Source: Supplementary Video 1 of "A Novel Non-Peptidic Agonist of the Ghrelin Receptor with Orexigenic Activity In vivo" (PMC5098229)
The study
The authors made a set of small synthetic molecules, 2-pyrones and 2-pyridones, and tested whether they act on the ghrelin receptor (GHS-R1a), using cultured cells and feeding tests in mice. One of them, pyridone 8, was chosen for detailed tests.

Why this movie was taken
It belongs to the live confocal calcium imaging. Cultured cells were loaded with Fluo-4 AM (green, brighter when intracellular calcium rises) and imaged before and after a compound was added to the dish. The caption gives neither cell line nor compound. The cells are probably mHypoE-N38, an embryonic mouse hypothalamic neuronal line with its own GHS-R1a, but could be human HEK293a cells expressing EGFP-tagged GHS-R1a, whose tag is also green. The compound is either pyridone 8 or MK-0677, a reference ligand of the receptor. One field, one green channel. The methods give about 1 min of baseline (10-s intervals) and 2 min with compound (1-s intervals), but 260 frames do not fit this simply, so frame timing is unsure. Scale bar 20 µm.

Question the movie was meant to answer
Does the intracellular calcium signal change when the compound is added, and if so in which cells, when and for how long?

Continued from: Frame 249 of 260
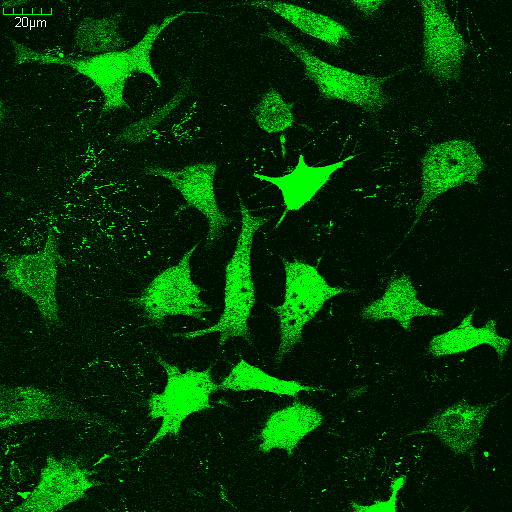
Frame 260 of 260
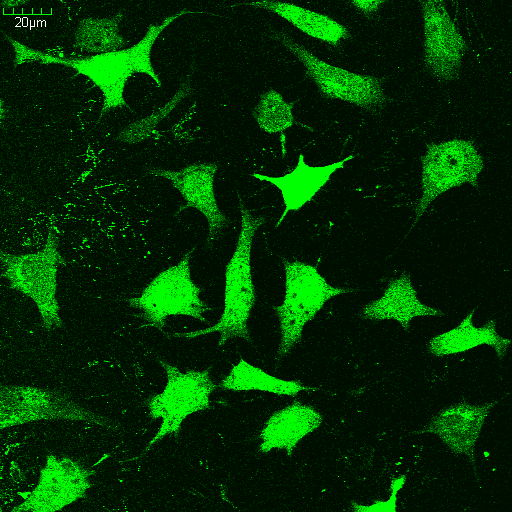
At least one cell is still releasing calcium as the movie ends. The left neighbour of the spindle holds its Fluo-4 level for most of the interval, then climbs to near saturation within the last three frames. The spindle and the cell below barely follow, and threads hold steady, so focus is unlikely. This cell has now risen, partly recovered and risen again more than once, which fits repeated ER release under continuing Gq/IP3 drive, with SERCA refilling the store between episodes. Pulsed calcium entry remains possible.

Other changes are less secure: left-edge somata gain by about a third, but mostly early in the interval, just as threads right of the bright branched cell fade and vacuoles blur in the spindle's right neighbour, suggesting a slight lift in focus. The small rounded cell does not flare again.

Overall, cells that were quiet at baseline probably responded widely from about frames 186–189, then diverged into recovery, sustained signal or repeated rises. Agonist action through GHS-R1a fits, but this movie alone cannot show it.

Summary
Resting cells keep cytosolic calcium low by pumping it into the ER and out of the cell. Through Gq, an active GHS-R1a would raise IP3 and open ER calcium channels. Pumps would then restore rest, unless calcium entry or renewed release sustains the signal. Frame timing is unsure, so I give frames. The cells lack the sharp membrane outline seen in Supplementary Videos 2 and 3, so they are probably mHypoE-N38.

From frame 1 to about 180, no cell showed convincing calcium release. Fluo-4 dimmed gradually from about 85, with abrupt shared changes near 144–153 and 181–186. Cell-free threads changed too, fading first on the left while those right of the bright branched cell stayed as bright as at the start until about 133. A tilted optical section sinking below the cells explains this better than bleaching, and many threads recovered later. The apparently uneven loss at 144 followed the order in which the confocal recorded the cells. By 189, nearly every soma had brightened steeply, to about 1.4 to 3.7 times its highest baseline level. Left-edge cells then fell most of the way back, while others stayed bright or rose again. A small rounded cell rose alone near 212–215 and flared near 223–226, and the spindle's left neighbour rose again just before 260. Many cells remained far brighter than at frame 1, although the cell-free threads were not, which supports a real, lasting calcium rise.

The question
The movie answers partly. Intracellular calcium probably rises in nearly every cell from about frame 187; some rise may have begun by 186, hidden in refocusing. The rise is transient in some cells, such as those at the left edge, and sustained or repeated in others until at least 260, so its full duration is not captured. Frames 186–189 show the onset, 200–215 the divergence while threads are steady, and 212–215, 223–240 and 257–260 the independent rises that focus cannot easily explain. The shared steps at 216 and 220–223 are focus changes.

The movie does not show when compound arrived, so the delay is unknown, and it cannot identify the compound, receptor or calcium source. Disturbances near 144 and 181 could be additions, but neither is marked. Focus shifts and saturation prevent reliable amplitudes, and line-by-line recording blurs onset order by up to a frame. A vehicle addition and a GHS-R1a antagonist would be needed to exclude mechanical stimulation and test receptor dependence.

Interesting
First, some cells rise repeatedly, notably the spindle's left neighbour and the small rounded cell. This could reflect repeated IP3-driven release or, if the cells are neuronal, pulsed calcium entry. I am fairly confident of the independent rises, but not their source. Calcium-free medium, store depletion with thapsigargin and longer recordings would help.

Second, neighbours recover differently: left-edge cells fall back while the small tapered cell stays bright. Receptor number, pump capacity or calcium entry may differ. I am moderately sure, because saturation hides some declines. A ratiometric or lower-affinity dye, followed by receptor staining of the same cells, would test this.

Third, dark spots in the spindle and its right neighbour probably mark dye-excluding vacuoles or organelles. Some are already visible at matching places near frames 45–67, so brighter cytosol and a higher section mainly reveal them; whether any formed during the response is uncertain. Lysosomal, endosomal and lipid-droplet markers, with z-stacks before and after addition, would identify them.

